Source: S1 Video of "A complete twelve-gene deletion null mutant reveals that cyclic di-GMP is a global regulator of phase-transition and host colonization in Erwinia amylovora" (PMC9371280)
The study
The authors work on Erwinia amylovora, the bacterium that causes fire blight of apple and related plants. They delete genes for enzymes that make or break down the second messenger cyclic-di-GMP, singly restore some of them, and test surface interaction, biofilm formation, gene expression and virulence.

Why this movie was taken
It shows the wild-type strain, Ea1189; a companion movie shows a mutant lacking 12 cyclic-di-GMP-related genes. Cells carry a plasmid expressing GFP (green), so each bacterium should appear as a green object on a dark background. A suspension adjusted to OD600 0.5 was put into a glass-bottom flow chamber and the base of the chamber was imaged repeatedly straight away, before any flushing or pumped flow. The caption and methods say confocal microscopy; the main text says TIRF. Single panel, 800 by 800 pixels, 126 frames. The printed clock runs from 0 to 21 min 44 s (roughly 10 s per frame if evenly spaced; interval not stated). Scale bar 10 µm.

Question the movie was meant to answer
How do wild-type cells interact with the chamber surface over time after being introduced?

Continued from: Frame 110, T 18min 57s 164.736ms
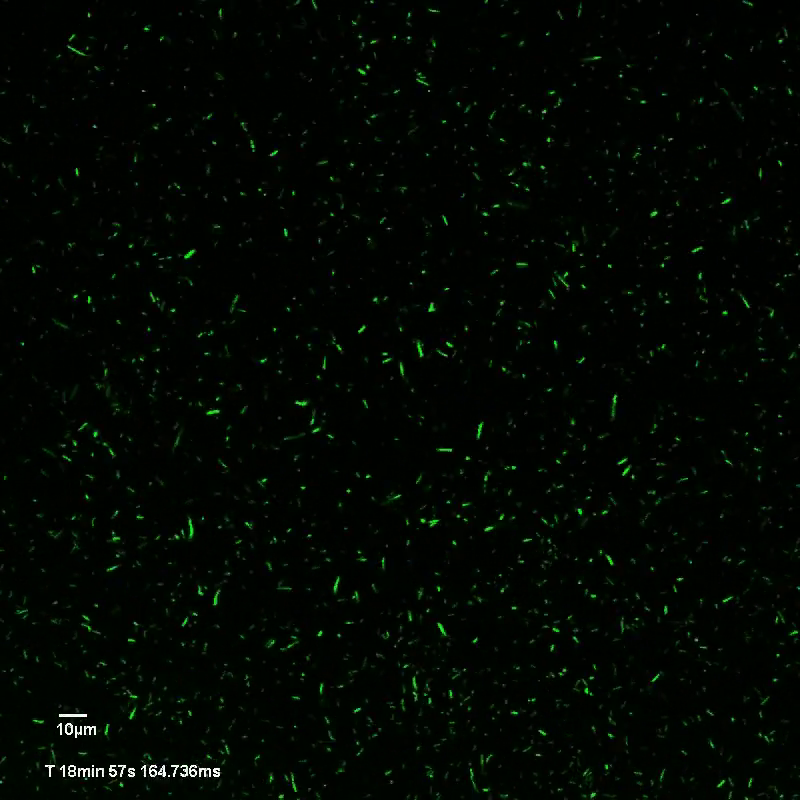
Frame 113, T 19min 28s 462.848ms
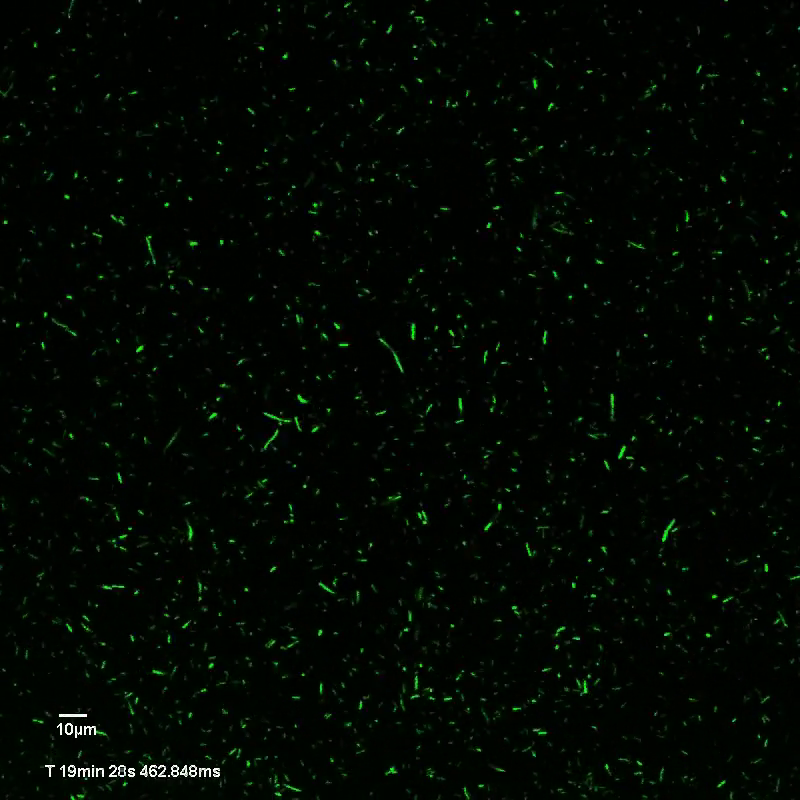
Wild-type cells near the glass are still mostly held by contacts that let them turn. The rod left of centre that had swung level keeps its site but tilts again by 19 min 28 s, so the firmer hold I inferred was temporary. Its neighbour also stays and tilts slightly, as expected if both keep a point anchor. The faint filament at left does the same on a larger scale: its visible stretch of about 11 µm swings further from vertical, to roughly 57° from horizontal by 19 min 28 s, about a nearly fixed upper end.

The two rods right of centre remain neighbours but do not stay parallel: they turn independently, separate by 6–7 µm, and change their relative angle. That weakens the case for adhesion. Another rod near centre tilts while shifting about 6 µm, more like a sliding or repeatedly remade contact than a fixed tether.

By contrast, the upright long cell right of centre barely moves, now for over a minute, and several lower-field holders keep their sites and angles. Another long, bent cell, about 15 µm, is clearly visible near centre only at the end, so its attachment is untested. Crowding is little changed, and no microcolony has formed.

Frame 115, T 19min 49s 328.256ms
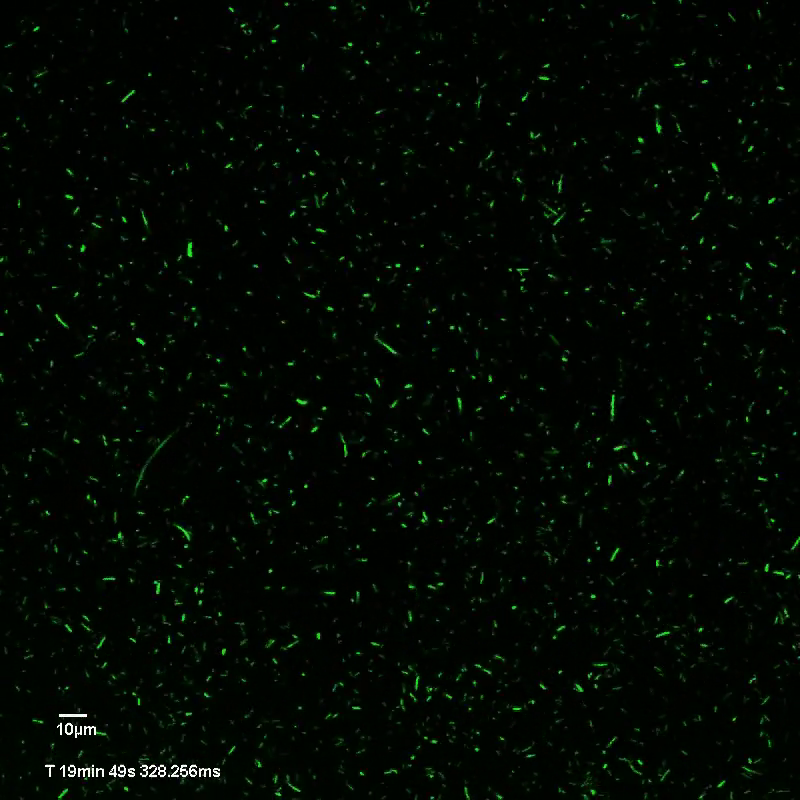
Wild-type cells of very different lengths are now hovering, pivoting or leaving, and length alone does not decide which. At left, the filament that has held by its upper end for about a minute still shows only a short stretch at 19 min 28 s, then curves down to about 28 µm by 19 min 39 s and stays nearly in place. It is probably an undivided cell bringing more of its body toward the glass; its faintness suggests it still lies slightly above. Just below, the 7–8 µm cell that had rocked in place since 17 min 44 s swings from upright to oblique with its lower end nearly fixed, then holds that angle, as a polar tether gaining a second contact would allow.

The bent cell near centre lingers within a few micrometres but tilts and shows less of its length, so it is loosely held at best. Two long cells left of centre vanish within 10 s. The upright cell right of centre stays put. The nearby pair seems to touch at 19 min 39 s, then part, offering no sign of lasting adhesion. The crowd is slightly denser, and no microcolony has formed.

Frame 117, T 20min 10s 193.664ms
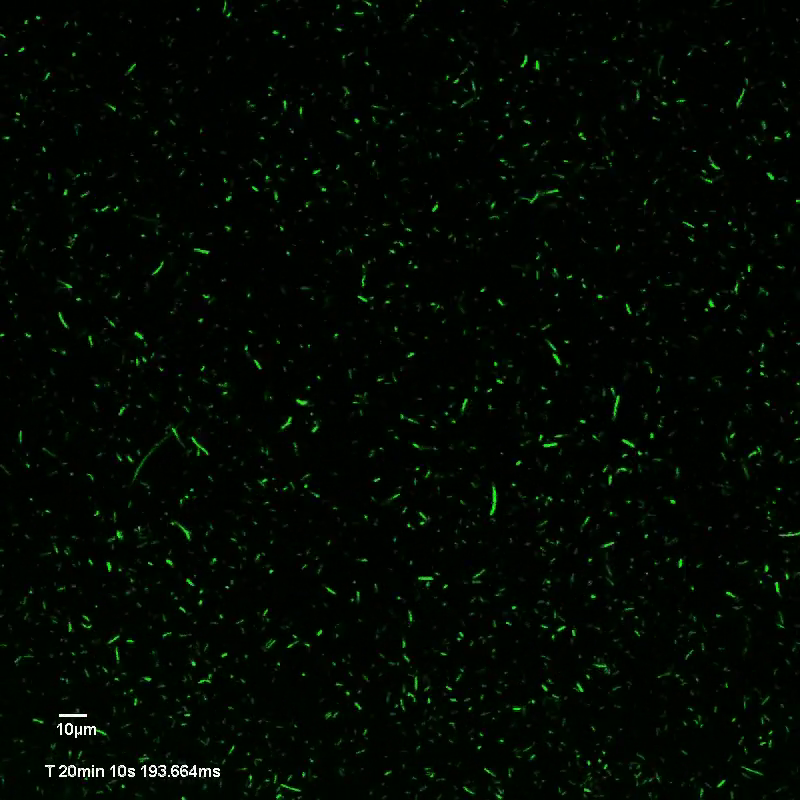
Wild-type cells are still exchanging rapidly above a small set of durable holders, and the two behaviours now sit side by side. The roughly 7 µm cell below the giant filament keeps the oblique angle it adopted earlier, so its polar tether may have gained a further contact. The upright cell right of centre holds with only a slight tilt, and a few shorter rods left of centre keep their sites.

The filament also lingers, but by 20 min 10 s its lower end has shifted slightly and a short bent segment lies at its upper end. That could be the filament flexing or another rod touching it. An 8 µm rod beside it seems to flip its lean while shifting a few micrometres, suggesting at most a loose contact.

The bent cell near centre has left, supporting the loose hold I suggested. Another long cell, about 14 µm, appears below centre at 20 min and is gone 10 s later. Crowding is little changed, and no microcolony has formed.

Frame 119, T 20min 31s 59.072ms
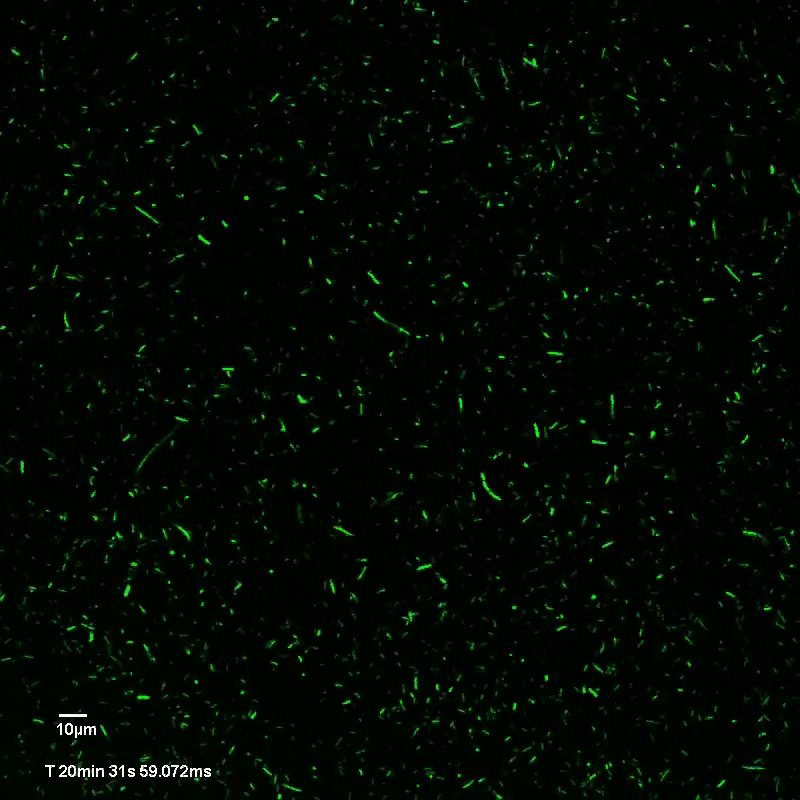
Wild-type cells continue to linger close to the glass without fixing to it, and one long cell shows how freely such a cell can move. This cell, below and right of centre and about 12 µm long, turns from upright to oblique and shifts 4–5 µm over 21 s. Its curvature also reverses, so it is probably rolling about its long axis or flexing, which argues against adhesion along its length. Near the right edge, another long cell creeps about 12 µm, if it is the same cell throughout, far slower than typical swimming. Near centre, a bright cell of 15–19 µm lies at 20 min 31 s within about 10 µm of where the bent one was lost; if it is the same cell, it had lifted off rather than left.

Firmer holds persist nearby. The upright cell right of centre keeps its site with only a slight tilt, and the 7 µm cell below the filament keeps its angle. A short rod right of centre tips past upright, then steadies, as a point tether would allow.

The filament remains, but the rod beside it is gone by 20 min 21 s, supporting a loose contact. Crowding is little changed, and no microcolony has formed.

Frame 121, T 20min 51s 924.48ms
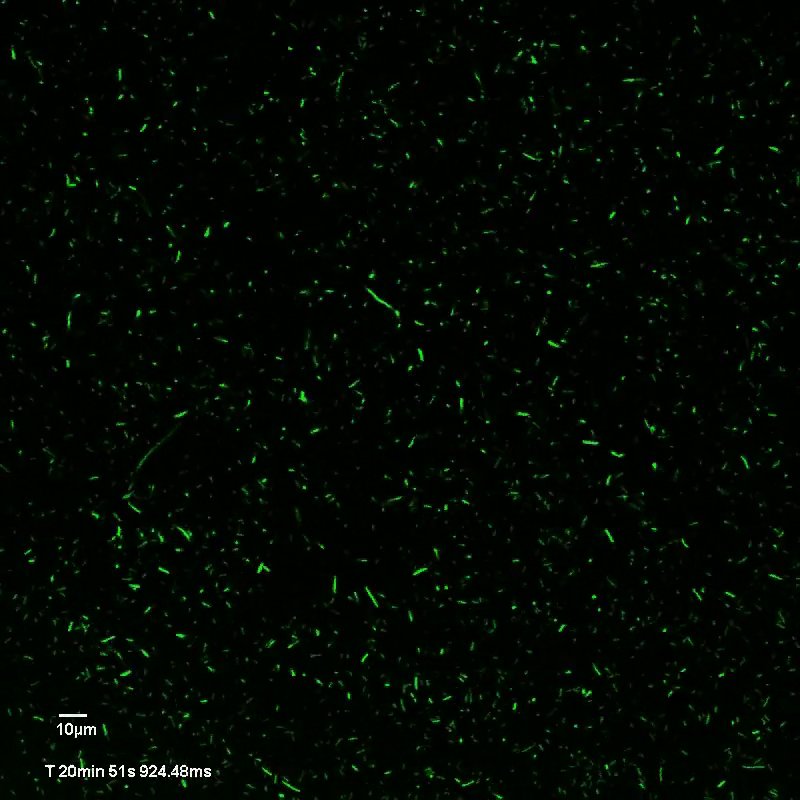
Wild-type cells are still pivoting on small contacts while the long ones hover and leave. A roughly 15 µm cell near centre fades almost entirely by 20 min 41 s, then reappears bright 10 s later about 8 µm away. If it is the same cell, it probably lifted or rocked off the glass and came back, with no lasting anchor. The 12 µm curved cell is gone by 20 min 52 s, confirming that its hold was loose. An upright cell of about 8 µm, right of centre, also disappears; if it is the holder I have followed, even a two-minute hold was reversible.

Below centre, a second rod crosses a holder at 20 min 41 s and is gone by the next frame, while the holder stays, so touching did not produce a lasting pair. The giant filament remains, but the short segment at its upper end swings on its own, favouring a separate rod. The 7 µm cell below it holds. Crowding is little changed, and no microcolony has formed.

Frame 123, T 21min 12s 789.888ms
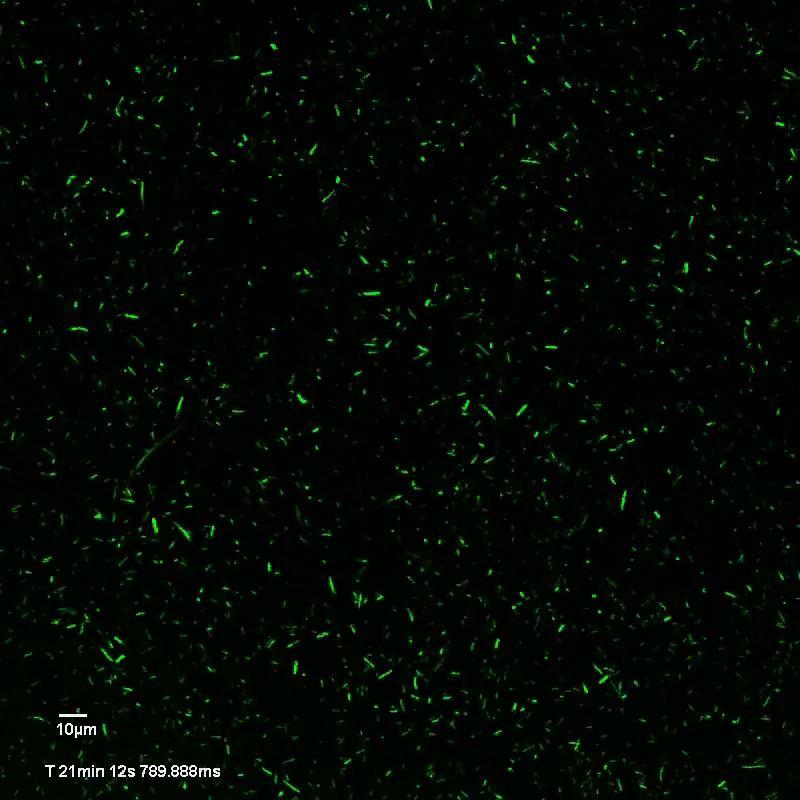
Wild-type cells still divide into pivoting holders and visitors that leave within seconds. Right of centre, one rod lies level at 20 min 52 s and 21 min 2 s, then swings to oblique by 21 min 13 s without leaving its site, as a point tether under flagellar or Brownian torque would allow. Another, above it, is touched by a second rod at 21 min 2 s; 10 s later the second rod is gone and the holder has turned level. This is one more contact that did not become a lasting pair.

The roughly 15 µm cell near centre is gone by 21 min 2 s, so its return to the glass brought no firm hold. The giant filament stays with its shape and angle little changed. Its lower part remains brighter than its upper end, so the lower part probably lies closer to the glass for now. The rod at its upper end steepens independently, strengthening the case that it is a separate cell.

The 7 µm cell below the filament and the holder near the scale bar keep their sites with little tilt. Of two long cells near the lower edge, one stays fixed while the other rocks by about 20° in place, so its contact is not along the whole body. Crowding is little changed, and no microcolony has formed.

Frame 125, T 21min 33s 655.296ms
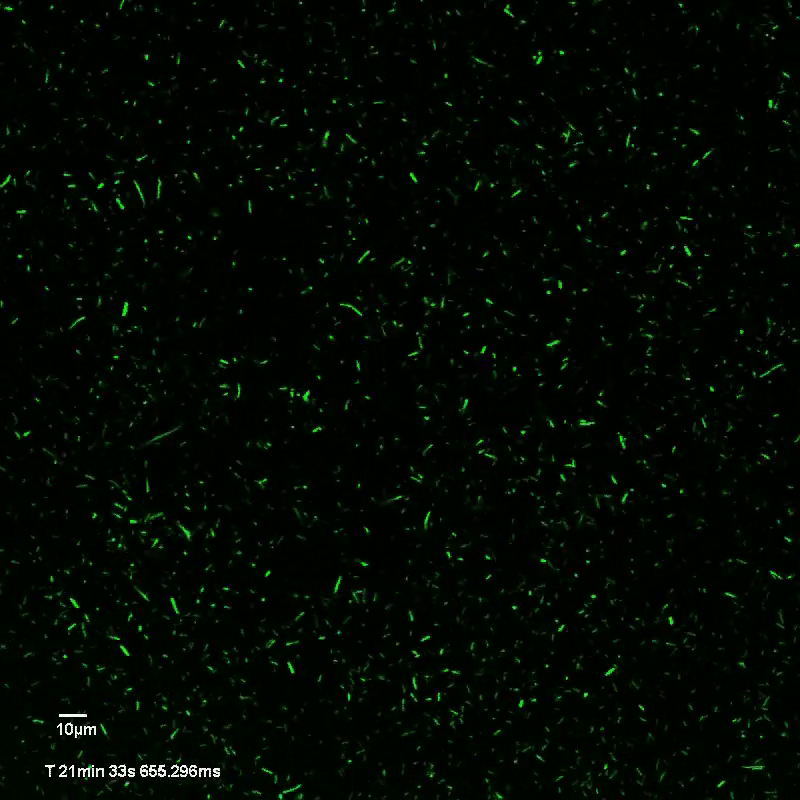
Wild-type cells keep swivelling on point contacts, and the giant filament is swinging on one again. Its upper end stays nearly fixed while the body swings to a shallower angle by 21 min 34 s and its lower part, brighter until now, dims. That suggests one end held on or very near the glass, with the rest free to turn and lift. The rod at its upper end is gone, confirming a separate cell.

Left of and below centre, a rod reverses its lean about a nearly fixed lower end, and the long holder at the lower edge that had been rocking slightly now flips its tilt completely. The other edge cell, the 7 µm cell below the filament and the holder near the scale bar stay put.

Pairs behave as variously as single cells. A V-shaped pair at lower left no longer remains as a pair, whereas the other V-shaped pair, left of centre and in place since before 17 min, still holds. One durable pair could be two cells anchored side by side or true cell–cell adhesion. Crowding is little changed, and no microcolony has formed.

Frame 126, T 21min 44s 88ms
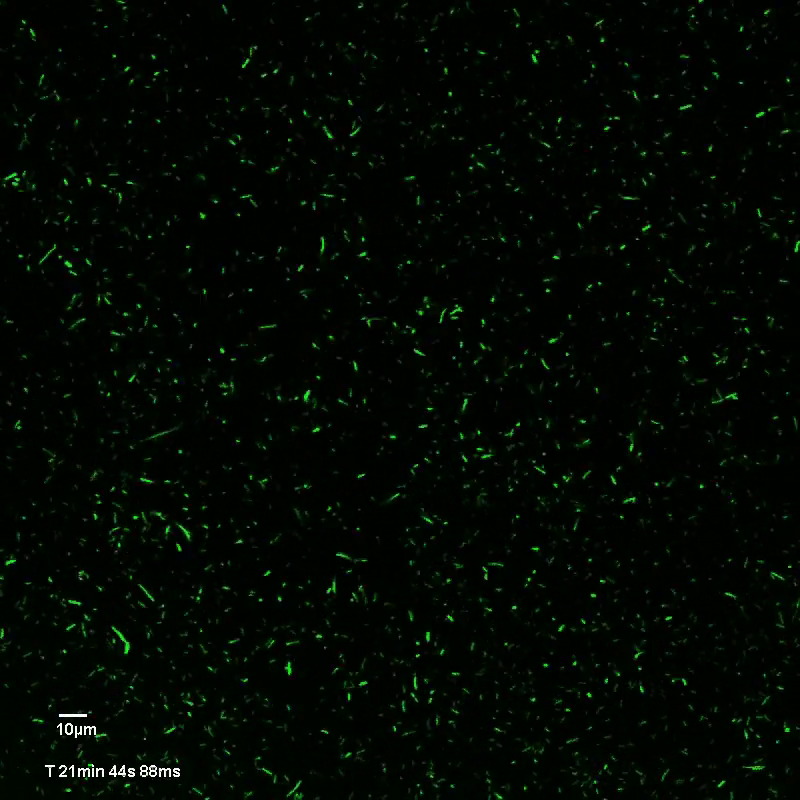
Wild-type cells end the movie as they have spent most of it, with fast-changing visitors above a scattered minority of holders whose contacts often still allow turning. In the last 10 s most bright upper-field cells are replaced, including the long curved one left of centre. The giant filament keeps its new shallow angle, and the 7 µm cell below it and several rods near centre stay put. Below centre, an upright rod tips to an oblique lean at its site, as a point tether would permit. By the scale bar, a level rod now lies where the holder had leaned; either it swung or another cell replaced it.

At lower left, a short holder now appears as a bent object about 11 µm long. Growth cannot explain this in 10 s; probably a second rod has met its end, or more of its body has tipped onto the glass.

Over nearly 22 minutes, bright cells near the surface rise from about a dozen to about 500, and some attach singly, without microcolonies. The cell that pivoted below centre until about 9 min still holds its site and lean. Without flushing, adhesion strength is untested, and any role for cyclic-di-GMP needs the mutant comparison.

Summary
Wild-type *Erwinia amylovora* reaches the glass from unflushed suspension, probably by swimming and settling, and only a minority of cells hold on. At time zero several dozen scattered single cells lay near the surface, about a dozen of them bright, and a few kept their sites through 3 min 18 s, so attachment began almost at once. Numbers then rose steadily, first in the lower field and across the whole floor from about 9 min. Bright cells numbered about 270 at 14 min 26 s and about 500 from 20 min on, too fast for division to explain.

More than half of the bright cells changed site or left between frames. Holders often swivelled in place, as if tethered at one point; some steadied, and some later turned or left. The clearest case is a rod just below centre that swung in most frames until about 9 min 2 s, then kept one site and nearly one lean to the end. Long cells lingered, rocked or departed, and a roughly 28 µm filament stayed from 18 min 36 s to the end, swinging about its upper end. Close pairs seldom lasted, though one held for over five minutes before parting and a V-shaped pair still holds near the end. No microcolony formed. Fimbriae, flagella and matrix are candidate anchors from other work (PMC12910134); none was imaged.

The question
Wild-type cells increasingly populate the surface, mostly through brief visits, while a smaller number attach singly and often reversibly. The movie answers this partly. The accumulation is clear from time zero, 14 min 26 s and 21 min 44 s. Durable attachment is shown by one rod near the lower right edge, which keeps site and angle from 14 min 26 s to the end, and by the rod just below centre, which shows both states: pivoting to about 9 min 2 s, then fixed to within about 15°.

Frames about 10 s apart miss fast swimming and very short contacts, and nothing was flushed, so adhesion strength is untested. In the companion movie of the 12-gene mutant, visible cells stay below about 50 at any time over 42 min, with no comparable build-up. That fits a need for the cyclic-di-GMP network in reaching or keeping the surface, but differences in loading, focus or GFP brightness are not excluded, and neither movie measures cyclic-di-GMP.

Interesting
First, some cells are far longer than typical rods, including the filament. They could be division-arrested cells, or end-to-end chains. I am confident of the filament's length, because it persists for three minutes, but not of its cause; similar lengths at 3 min 39 s and 14 min 47 s were seen in one frame each. Membrane and DNA stains would distinguish these, and comparing lengths in the mutant and in plasmid-free cells would test whether cyclic-di-GMP or GFP carriage matters.

Second, many holders turn about a nearly fixed site, and firming can last for many minutes or reverse. Early adhesion may therefore rest on one or few contacts, turned by flagellar motors or Brownian motion, with more contacts added later. Other bacteria adhere to glass through several tethers that each bind reversibly, and strengthen within minutes (PMC5491521). I am confident of the pivoting, less of the anchor. Fast imaging of non-flagellated, motor-dead and fimbrial mutants, with labelled appendages, would test it.

Third, cells crowd without clustering, and contacts between them rarely last. Adhesion to glass may precede cell–cell cohesion, perhaps because matrix is not yet abundant. I am moderately sure no clusters formed, but the explanation is a guess, and the few durable pairs could be true adhesion or neighbours anchored separately. Longer imaging after flushing, with matrix stains and amylovoran, levan or cellulose mutants, could test it.

